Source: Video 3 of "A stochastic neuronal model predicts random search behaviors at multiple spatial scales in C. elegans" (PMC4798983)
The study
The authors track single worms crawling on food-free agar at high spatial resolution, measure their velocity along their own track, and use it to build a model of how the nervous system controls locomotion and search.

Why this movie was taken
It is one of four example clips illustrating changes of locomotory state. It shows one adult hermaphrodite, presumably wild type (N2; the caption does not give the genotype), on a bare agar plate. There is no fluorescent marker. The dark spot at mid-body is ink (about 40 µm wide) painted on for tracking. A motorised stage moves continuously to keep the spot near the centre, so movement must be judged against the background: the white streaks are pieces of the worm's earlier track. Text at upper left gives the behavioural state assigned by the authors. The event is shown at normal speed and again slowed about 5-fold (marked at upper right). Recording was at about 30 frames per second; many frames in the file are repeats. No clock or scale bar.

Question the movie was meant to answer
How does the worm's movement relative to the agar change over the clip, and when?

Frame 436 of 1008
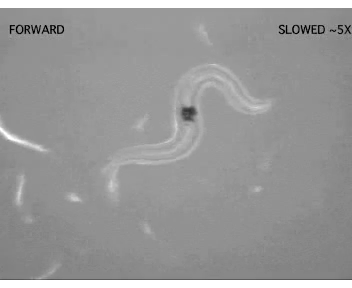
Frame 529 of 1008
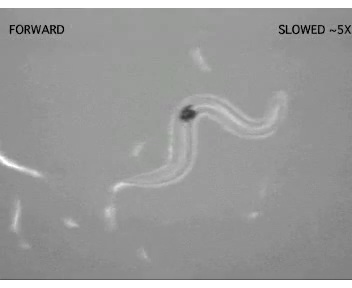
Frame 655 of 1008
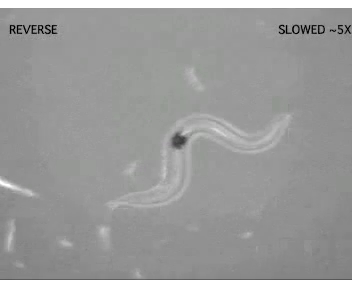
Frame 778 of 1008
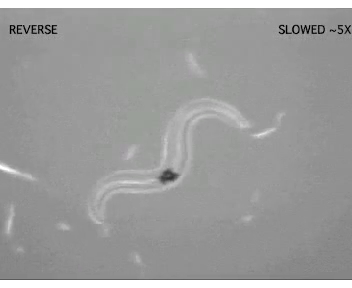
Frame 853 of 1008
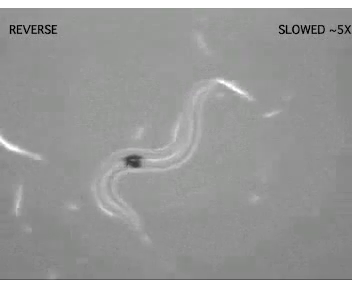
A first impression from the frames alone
Head keeps swinging while the midbody stands still, then stops before backward motion begins. Seen: the ink spot holds its place on the agar while the head unbends outward by about one and a half spot widths (575 to 604). Reversal follows and cuts this head movement short. Known: head and body motor rhythms can be partly uncoupled. Inference: the pause may be staged, with midbody propulsion stopping first, head bending next, and the backward wave starting last. Passive elastic unbending of a relaxing neck is the main alternative, and this is one event.

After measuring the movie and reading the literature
Worm's head keeps bending after midbody stops
In one event, a crawling worm stopped for about 0.4 s before backing up, and its head went on swinging across to the other side and turned back only once the body was already moving backward; in the one comparable pause available, head and body stopped together.

A crawling C. elegans pushes itself by sending bends from head to tail. The source paper calls it paused when an ink spot at mid-body stops moving along the track. Does the rest of the animal stop too? In the movies, 1 of 2 pauses that follow forward crawling says no, and the other says yes. The claim is therefore about one event.

In Video 3, with stage motion removed using the background streaks, the spot is at rest by slow-pass frame 563 and its along-track position changes by 0.2 px up to 593. From 559 to 587 the head tip moves 22.8 px over the agar and the spot 0.4 px. Curvature from tailward of the spot to halfway along the front of the body is unchanged, while the front end switches from bending one way to bending the other. The swing ends 0.2-0.33 s after the spot stops in the normal-speed pass, in all 9 settings. That pass is the same event, so it checks the measurement, not the biology.

The first reader's sequence is not upheld. Most of the swing comes before frame 587, it goes past straight, and a further small bend overlaps the first backward movement of the spot (599-623). The head turns back at about 628, when reversal is brisk.

The comparison pause goes against a general rule. In Video 1 the head swing ends with the midbody or slightly before it, in 18 of 18 settings, and the head is then nearly still. Videos 2 and 4 cannot be counted: one has no background marks and no identifiable head end, the other has a streak on the head.

The best reading is an actively driven bend confined to the front while the body wave is halted. It may be the crawling rhythm running on, or a separate head-cast. Its peak rate (10.1 degrees per frame) is inside the range of eight sweeps outside pauses (5.3-11.4) but near the top, so speed does not decide. Passive recoil is disfavoured by the change of side, yet one exponential fits the time course nearly to noise, and it stays open. No muscle or neuron signal was recorded; the cause is untested.

The paper's figures for this experiment plot the spot only, and the passages I read do not describe the head in pauses. The nearest known work shows head-casts that end ahead of midbody and increase when body waves slow. What remains new is the timing of one such bend within an ordinary pause before reversal. Its use is as a reminder that a paused spot need not mean a paused worm.

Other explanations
(a) Passive recoil of a relaxing neck, about 0.18. For: one exponential (time constant 20 +/- 3 slow frames, about 0.14 s) fits 559-623 with rms 5.9 deg, close to the noise, so the time course does not exclude it. Against: the tip passes straight and bends to the other side.
(b) Staged programme as the first reader put it (midbody stop, head stop, then backward wave), about 0.05. Against: head bending overlaps the first backward motion, and Video 1 shows no lag.
(c) Tracking or video artefact, under 0.02: both passes and 17 of 18 settings agree on a lag of 0.2-0.33 s or 26-32 slow frames.
Head-cast against continued crawling rhythm is a split inside the best explanation, unresolved.

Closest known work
NEAREST: PMC7014571 (opened, passages). It separates bends that travel to the tail from 'head-casts' that end anterior to the midbody, driven by SMD neurons, and finds more head casting when the body wave is slowed. Same: a head bend not propagated past the front. Left as new: only the timing of one such bend inside a natural sub-second pause before reversal.
PMC5780042 (opened, passages): head and tail undulate at different frequencies when the neck is inhibited. Separable rhythms; optogenetic, not natural pauses.
PMC4562599 (opened, passages): tyramine suppresses head movements in touch-evoked backward escape. Here the reversal is not known to be touch-evoked.
PMC6736843 (opened, passages): RIS activity precedes slowing and reversals and is linked by its authors to the source paper's pause states; stimulated worms hold posture. This would predict a still head, unlike this event.
PMC3604732 (opened, passages): measures head swings against body movement in forward runs only.

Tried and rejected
Lag in Video 1: tested in 18 settings, none positive. Passive recoil by exponential fit: fits near noise, does not discriminate. Head end of Video 2 by taper: ends too alike; the same measure in Videos 1 and 3 gives a blunter head end. Agar-frame tracking in Video 2: no streaks. Video 4 head curvature and Video 3 tail tip: streak contamination. Micrometre scale: spot width and worm length disagree, so pixels and spot widths are used. 'Head stops before reversal': rejected on timing. Backward onset time: depends on threshold. Literature searches found related work only; this is not proof of absence.

